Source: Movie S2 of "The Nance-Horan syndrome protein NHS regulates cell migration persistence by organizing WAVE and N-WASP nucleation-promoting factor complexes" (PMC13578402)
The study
The authors use CRISPR/Cas9 to inactivate NHS, the gene responsible for Nance-Horan syndrome, in untransformed human mammary epithelial cell lines. They film single cells moving at random on a flat surface and ask what the NHS protein does at the cellular level.

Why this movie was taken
It belongs to the random migration assay in a second cell line, hTERT-HME1, after the same assay in MCF10A cells. Left panel: parental hTERT-HME1 cells. Right panel: NHS knockout cells; two independent knockout clones were studied, and the label does not say which one is shown. Images are greyscale transmitted light with no fluorescent marker described. Cells were sparse, on fibronectin-coated dishes, filmed with a 10x objective starting 24 h after seeding, one image every 10 min. Blue lines are the tracks of individual cells, followed by hand. The printed clock gives elapsed time in h and min, from 00:00 to 06:40 in the usable frames. Scale bar 100 µm.

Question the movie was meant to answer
How do single cells with and without NHS move over time, in path, direction and speed?

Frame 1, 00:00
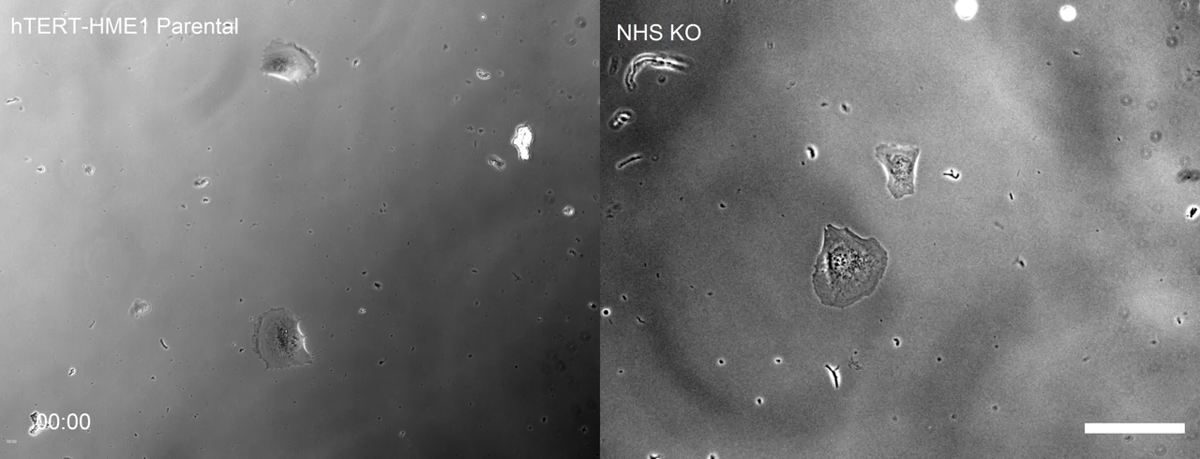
Each hTERT-HME1 cell is an isolated mammary epithelial cell that crawls on fibronectin. Integrins grip the matrix, Rac signalling through the WAVE complex drives Arp2/3 to build branched actin that pushes out a lamellipodium, and myosin contraction brings up the rear. With no neighbours or imposed gradient, a cell must choose its own front, so how long that front lasts sets how straight it travels. In other work, NHS-family proteins carry a WAVE-homology domain and interact with this actin machinery, and the relative NHSL1 restrains migration in some cells. Loss of NHS could therefore change protrusion strength, front stability or both, altering speed and persistence separately.

After 24 h on the dish, the cells are attached and spread. Both parental cells look polarised: each has a broad, thin lamella opposite a thicker, refractile edge that is probably the rear, though only movement can confirm this. The NHS knockout cells have also spread, so this frame gives no sign that NHS is needed for adhesion. One is large, with angular margins around a granular centre; its smaller neighbour is wedge-shaped, and neither has an obvious single front. The compact bright body near the parental cells is probably a dead or detached cell. No tracks exist yet, so speed and direction remain unknown.

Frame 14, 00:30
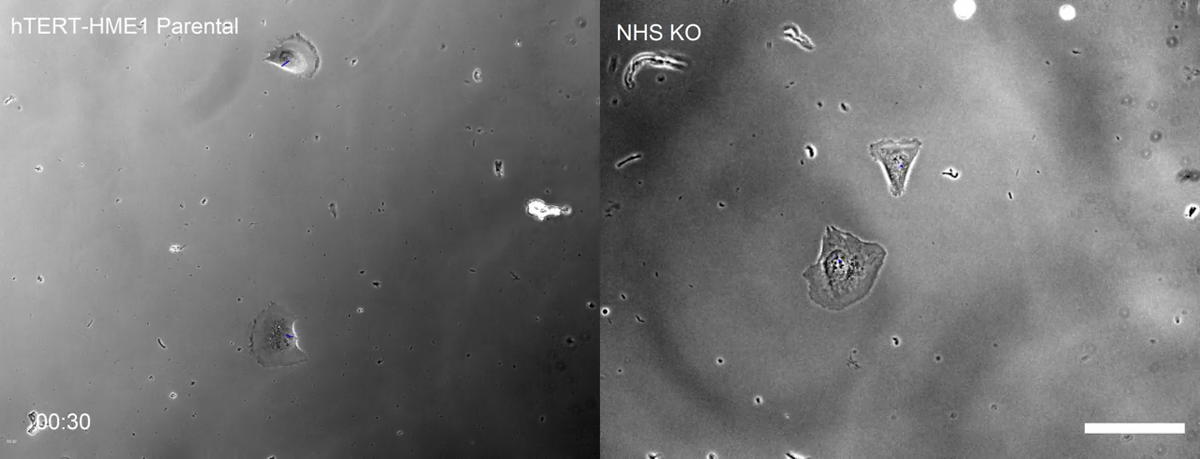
The cells are turning protrusion into slow net movement, and the parental cells largely confirm the polarity guessed earlier. Both nuclear regions advance by 7-8 µm toward the thin lamella. In the lower cell the refractile, concave edge opposite follows as the rear. In the upper cell only one end of the refractile edge becomes the rear: that end draws out into a pointed trailing corner, the rest of the edge runs along a flank, and the lamella becomes a fan-like front. This fits branched-actin protrusion at one side coupled to actomyosin contraction at the other.

The smaller NHS knockout cell now has a clear front as well: it has reshaped from a wedge into a triangle, with a broad edge leading away from its larger neighbour and a narrow tail behind. NHS is therefore not strictly required for polarising. The large knockout cell extends its margin on one side but hardly shifts its centre, so its protrusion yields little translocation. Tracks this short cannot separate genotypes. The bright body tumbled about 70 µm without spreading, supporting loose, detached material.

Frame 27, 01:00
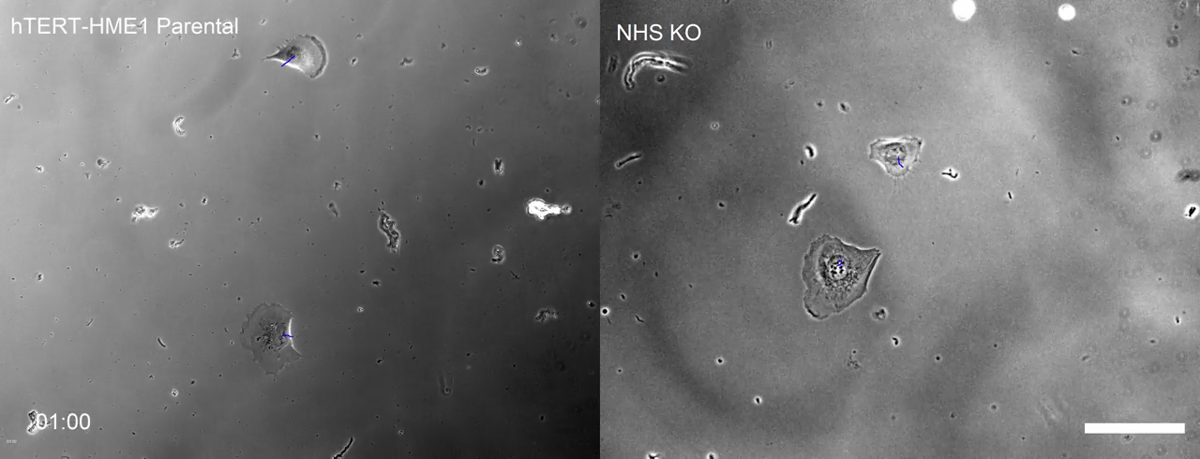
The parental cells keep their original fronts, while the NHS knockout cells are reorganising theirs with little net travel. The upper parental cell pushes its fan-shaped lamella a few micrometres further along the same heading, still trailing its pointed corner. The lower one extends its broad front as its concave rear follows, so polarity in both has now lasted an hour.

The smaller knockout cell pulled in its narrow tail by nearly 20 µm, mostly within the first 10 minutes, while its broad edge barely advanced. The abruptness suggests rear adhesions gave way under myosin tension, so contraction and detachment can still work without NHS. The large knockout cell filled the concave bay on one flank with new lamella, then drew the opposite margin into a smooth, refractile, concave edge that resembles a rear. It may be breaking symmetry, but its nuclear region has hardly moved. With two cells per genotype, this contrast could be chance.

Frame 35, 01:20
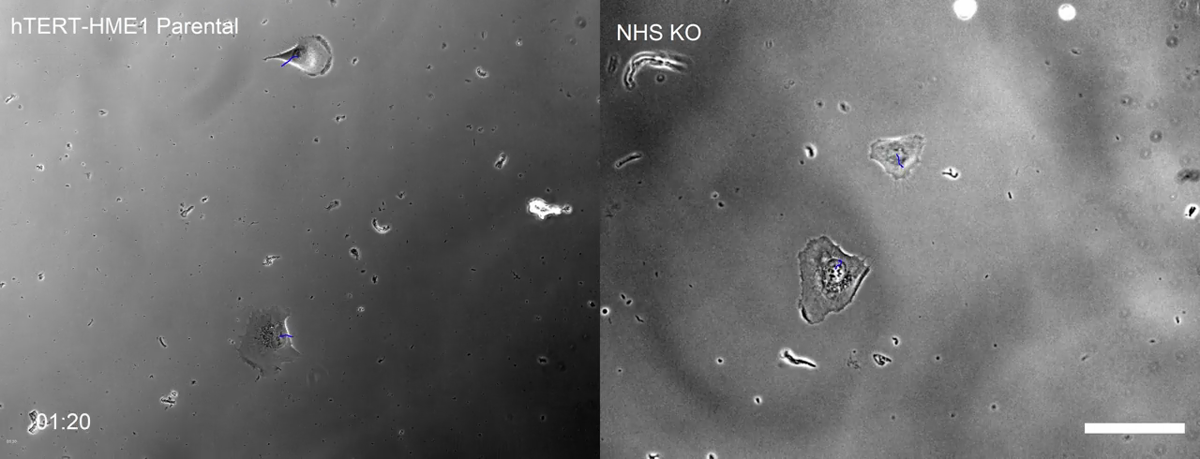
The large NHS knockout cell is now behaving as if the smooth, concave margin were its rear, which supports the earlier guess that it was breaking symmetry. Its pointed corner beside that margin pulled in by roughly 10 µm, mostly in the last 10 minutes, while the opposite lamella crept outward and the nuclear region shifted a few micrometres the same way. Rear contraction is probably outpacing protrusion, so NHS loss has not blocked front-rear coordination, but travel remains small. The rod that seemed to jut from this cell at 01:10 was drifting debris, not a protrusion. The smaller knockout cell only ruffled its margins slightly, without net progress.

The upper parental cell's fan advanced about 5 µm while its tail tip stayed put, stretching the cell into a fan with a narrow tail. Its rear adhesions are probably holding as the front pulls, building tension. The lower parental cell kept its polarity but barely moved, so slow travel is not unique to the knockouts.

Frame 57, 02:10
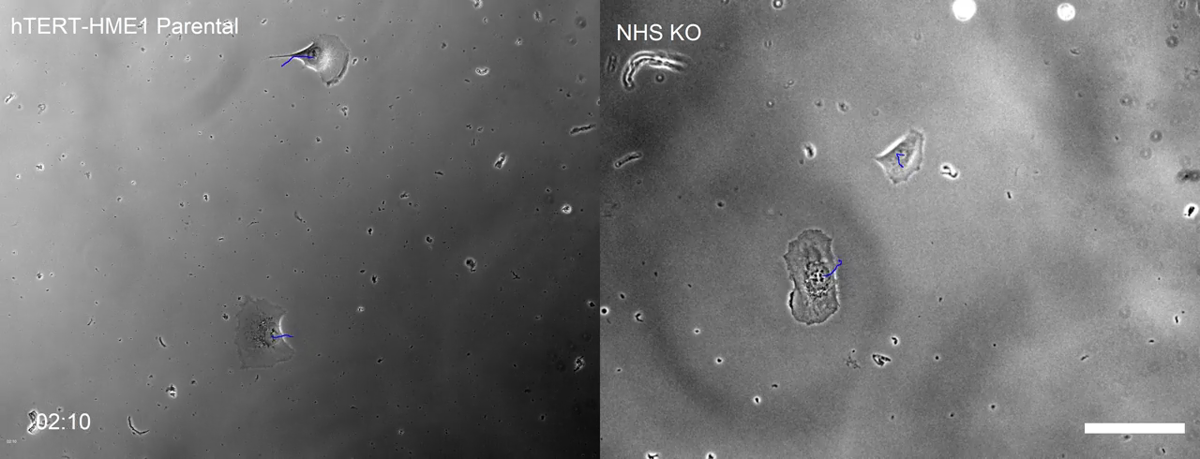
The large NHS knockout cell has completed its symmetry breaking and now translocates as a whole. Its pointed rear corner pulled in by almost 30 µm, nearly all by 01:40, and the nuclear region followed by nearly 20 µm while the opposite lamella advanced about half as far. The cell ends up elongated across its direction of travel. Rear release followed by slower protrusion fits myosin-driven retraction, so NHS loss does not prevent productive steps.

The smaller knockout cell has turned its polarity instead. From about 01:50, the broad edge I called its front became concave and refractile, like a rear, while lamella extended along another flank; its track hooks and net travel stays small. Competing fronts could explain this, but one turn cannot be pinned on NHS loss.

The upper parental cell holds its heading: fan and nucleus advance about 15 µm while its tail thins but stays anchored. The lower parental cell keeps its front and gains only a few micrometres.

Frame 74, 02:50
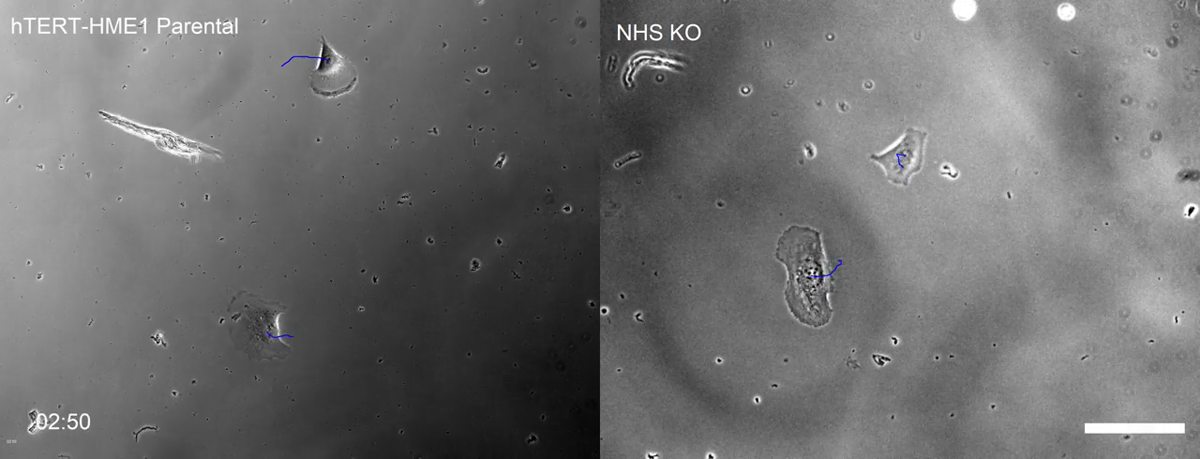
The upper parental cell finally released its anchored tail, as the tension-building idea suggested. Its tip snapped in by roughly 35 µm between 02:10 and 02:20, and by 02:30 the tail had become a smooth, straight rear edge. Rear adhesions probably failed under myosin tension, although adhesion disassembly could have triggered the release. The nuclear region then followed by 10-15 µm, mostly after 02:30. Meanwhile the thick-rimmed lamella swung toward one flank and advanced about 10 µm there, so the front is turning while the cell body keeps its old course. Parental cells can therefore redirect their protrusion too.

The lower parental cell fans out its lamella and creeps forward a few micrometres, with its rear unchanged. The large NHS knockout cell keeps its heading, smoothing its rear margin into a longer concave edge and advancing several micrometres, so its polarity now outlasts a single step. The smaller knockout cell remodels its corners but gains almost no ground, suggesting that no front dominates.

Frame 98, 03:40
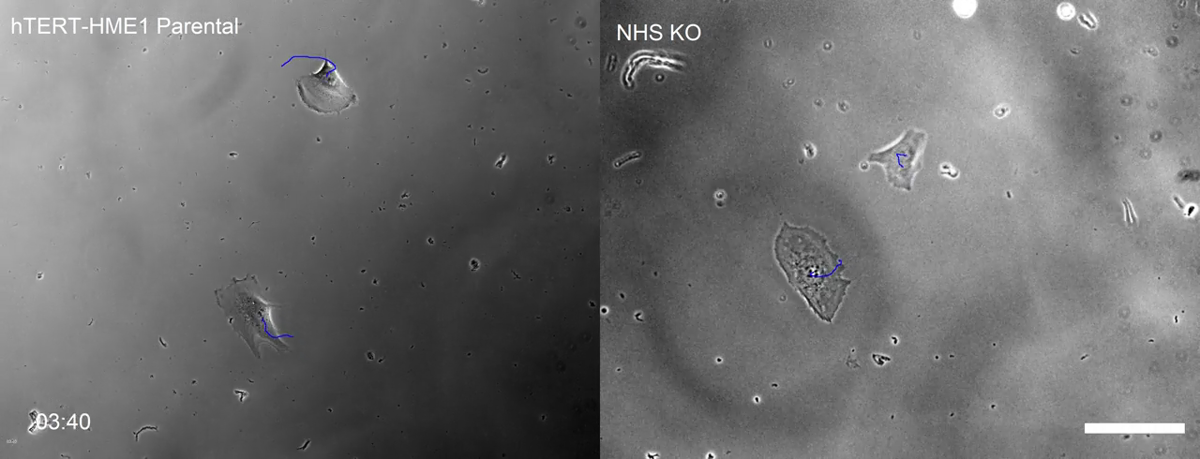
Both parental cells are turning with their fronts intact, while the large NHS knockout cell has lost its clear front. In the upper parental cell the body now follows the redirected lamella: the front advanced steadily by roughly 15 µm, the remaining pointed rear was pulled in by a similar distance, mostly after 03:30, and the track bends about 90°. The lower parental cell extends its lamella toward one end and narrows the opposite flank into tapered tails, while its nuclear region moves about 15-20 µm on the new heading. Gradual reorientation of Rac-driven protrusion, with contraction realigning behind it, would explain both.

The large knockout cell's former rear extended new lamella from about 03:10, and by 03:20 part of its old front flank had become smooth and refractile. Its nucleus stalled, so the polarity I called lasting did not hold. The smaller knockout cell drew out one corner without net progress. Poor front stabilisation without NHS is possible, but two cells cannot establish it.

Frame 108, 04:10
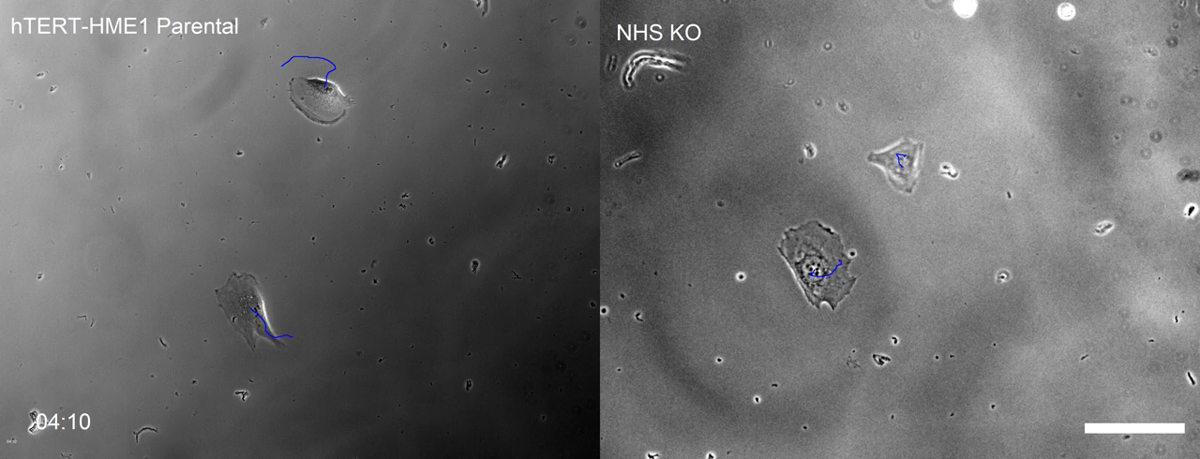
The parental cells keep converting protrusion into travel, while the NHS knockout cells reshape almost in place. The upper parental cell pulled in its pointed rear by roughly 15 µm, mostly by 03:50, leaving a smooth refractile rear behind a broad fan that advanced about 10 µm. This second rear release again fits myosin tension overcoming trailing adhesions. The lower parental cell's nuclear region moved roughly 10 µm along its new heading, behind its ruffled lamella, and one trailing tail shortened.

The large knockout cell drew in its narrow end by about 10 µm, mostly after 04:00, while lamella spread along its former rear and the old front flank became straighter and more refractile. It may be reversing polarity, but its nucleus stayed put, so the change has yet to produce a step. The smaller knockout cell pulled in one corner by several micrometres, and its track folds back on itself. Tension shared among several anchored corners could hold it there. In this pair, direction fails to persist, though the sample remains tiny.

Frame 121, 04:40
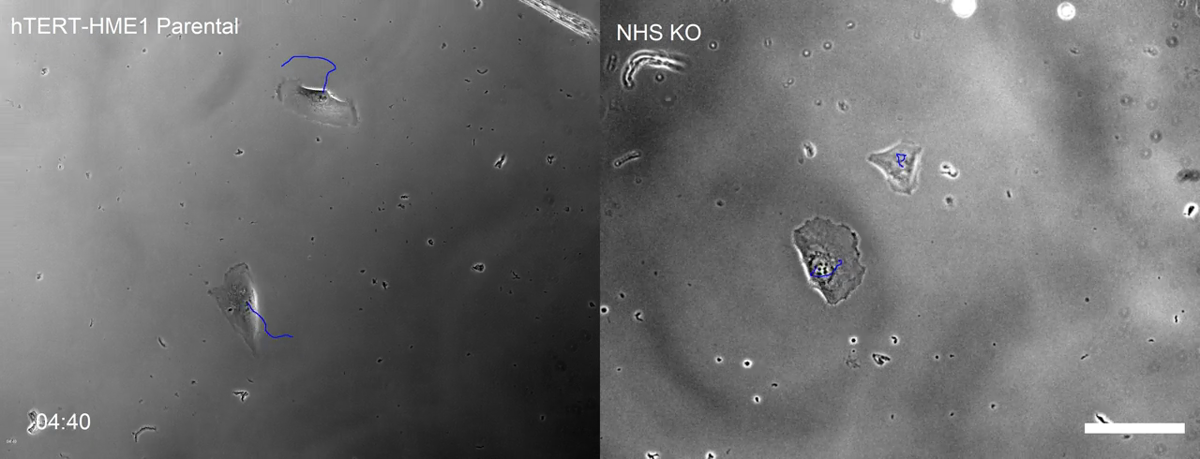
The large NHS knockout cell has now turned its polarity reversal into a small step, supporting the earlier guess. Its former front flank drew in gradually, its upper corner by about 15 µm, and became a smooth, refractile rear. Lamella on the opposite side spread by up to about 10 µm, and the nuclear region followed by roughly 5 µm back toward its starting point. Protrusion and contraction can therefore still cooperate without NHS, but switching the front cancels earlier travel. The smaller knockout cell keeps its anchored corners and stays in place.

The upper parental cell widened across its heading: lamella extended by about 10 µm at each end, while the middle of the front hardly advanced. Its nuclear region still moved nearly 10 µm ahead of a smooth refractile rear, so the body kept its course while two lateral fronts may have begun to compete. The lower parental cell pulled in one trailing tail, mostly by 04:20, leaving a single taper as its front and nuclear region advanced nearly 10 µm. Parental fronts can thus split, but neither cell has doubled back.

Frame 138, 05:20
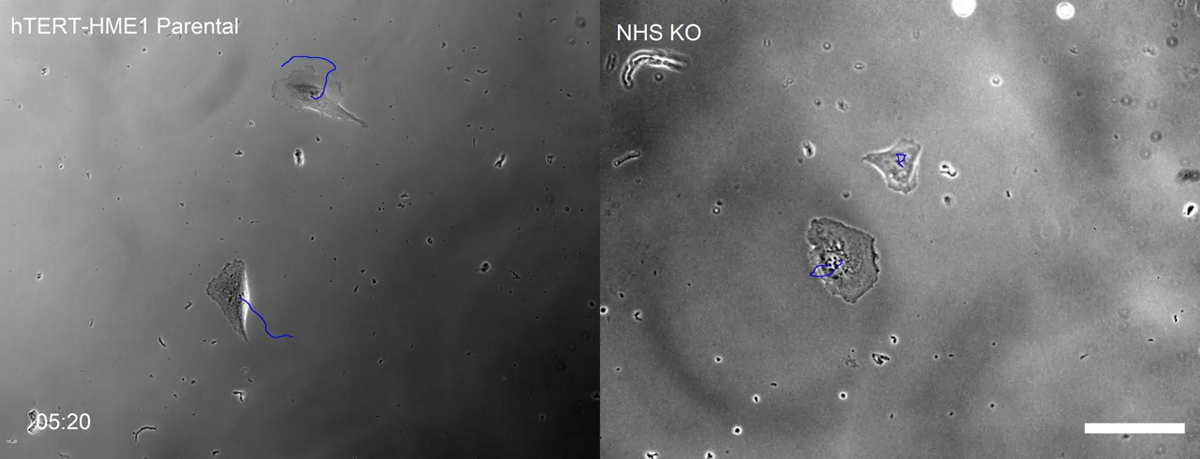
The large NHS knockout cell is now moving as a whole along its reversed heading. Its rear pulled in and its opposite lamella advanced by similar amounts, roughly 15 µm each, and the nuclear region followed by about 10 µm, folding the track back toward its start. The cell can therefore still couple protrusion to contraction without NHS, yet its travel largely cancels out. The smaller knockout cell draws out one corner by several micrometres but stays in place.

The upper parental cell resolves its competing fronts by turning. From about 04:50 the lamella at one lateral end spread round over its former refractile rear, while its old front withdrew and, by 05:10, the other end narrowed into a tail. Its track hooks away from that tail, so front switching is not unique to the knockout. Probably Rac-driven protrusion shifted, and contraction took over the losing end.

The lower parental cell keeps its heading. Its rear became straight and strongly refractile by 04:50, and its last tail pulled in by about 15 µm, mostly after 05:00, as trailing adhesions presumably gave way; its nuclear region gained under 10 µm.

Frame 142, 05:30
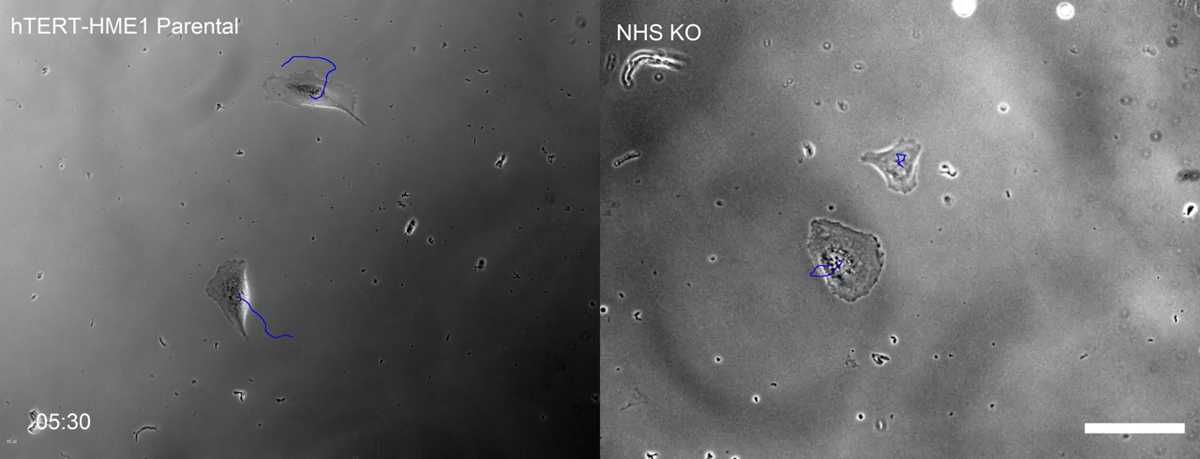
The upper parental cell is consolidating the turn it began around 04:50. Its lamella reaches several micrometres further at the end away from the tail, and a thin sheet also spreads along the flank beside the tail, on the side that used to be the rear. The opposite margin, its old front, is now smooth and refractile like a rear, while the tail tip stays nearly fixed. Protrusion probably now dominates on the former rear side as contraction flattens the old front, but the nuclear region has barely followed, so the new heading is not yet settled.

The large NHS knockout cell extends its leading lamella by roughly 5 µm along the reversed heading while its rear and nuclear region hardly move. This is protrusion without a body step so far, and 10 minutes is too short to call it a stall. The lower parental cell and the smaller knockout cell keep their shapes and gain essentially no ground, so pauses occur with and without NHS.

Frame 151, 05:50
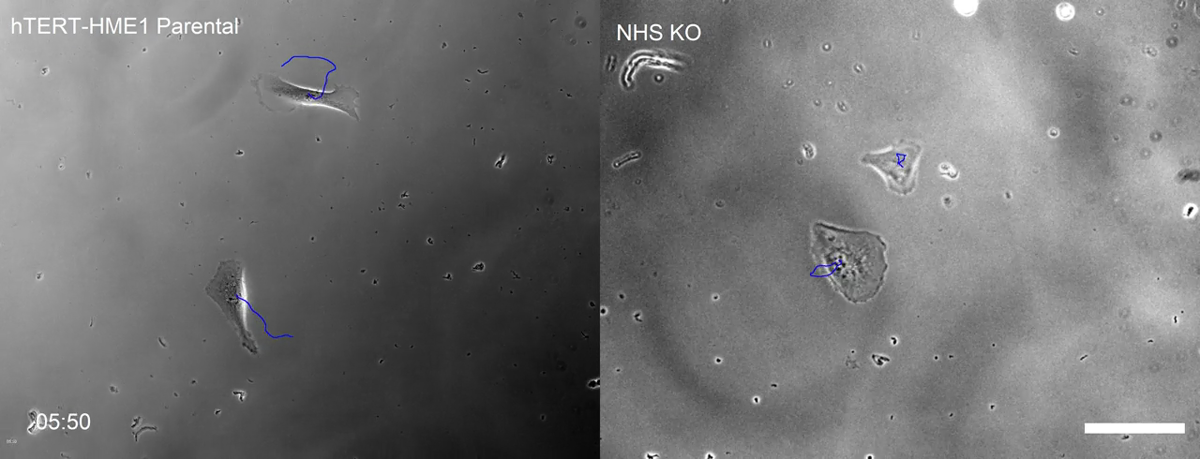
The parental cells are now protruding from ends that had been trailing, so both have opposing lamellae and gain little ground. In the upper cell, the narrow tail widens into a lamella, beginning by 05:40, as the opposite end pushes out roughly 10 µm. The sheet along its former rear does not last: by 05:50 that flank is smooth, concave and refractile, so my guess that protrusion would dominate there was wrong. Contraction along both flanks probably confines protrusion to the two ends, producing a tug-of-war and only a small nuclear shift.

The lower parental cell re-extends its trailing end by nearly 20 µm, almost all by 05:40, then thickens and ruffles the tip, suggesting renewed actin protrusion. Its old front and nuclear region stay put.

The large NHS knockout cell smooths one flank and advances its leading margin by only a few micrometres, with the nuclear region barely following. The smaller one stays in place. Competing protrusions and stalls are therefore not peculiar to NHS loss.

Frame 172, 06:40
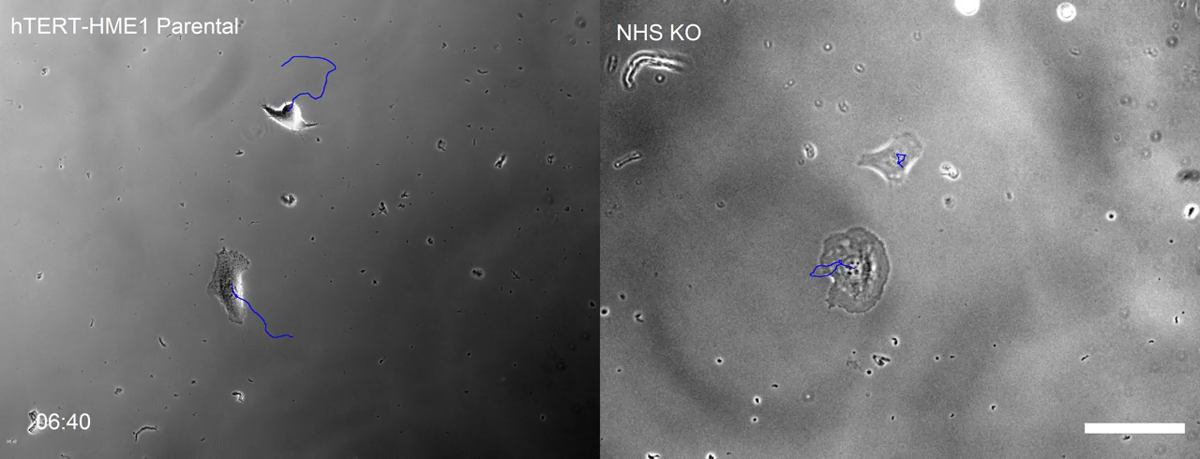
The upper parental cell breaks its end-to-end tug-of-war, then abruptly contracts. From 06:00 a new lamella spreads from one of its smooth flanks, so confinement of protrusion to the ends was temporary. One competing end pulls in by about 30 µm by 06:10, and the opposite flank becomes a refractile rear as the nuclear region shifts roughly 20 µm. Between 06:30 and 06:40 the broad fan disappears, leaving a thick, bright body with short, pointed remnants. Strong actomyosin contraction with loss of adhesion is likely; early mitotic rounding or injury could look similar.

The lower parental cell retracts its re-extended trailing end by nearly 30 µm, mostly between 06:10 and 06:20, then advances roughly 10 µm behind a ruffled front.

The large NHS knockout cell withdraws its pointed corner by 06:10 and spreads lamella around much of its margin, although its spread area hardly changes. Its nuclear region still moves nearly 20 µm along the reversed heading, carrying the track past its starting point. Its polarity therefore looks broader but not lost, because the rear margin draws in while the opposite margin gains a few micrometres. The smaller knockout cell rounds off one corner and extends another margin without net travel, remodelling without productive movement.

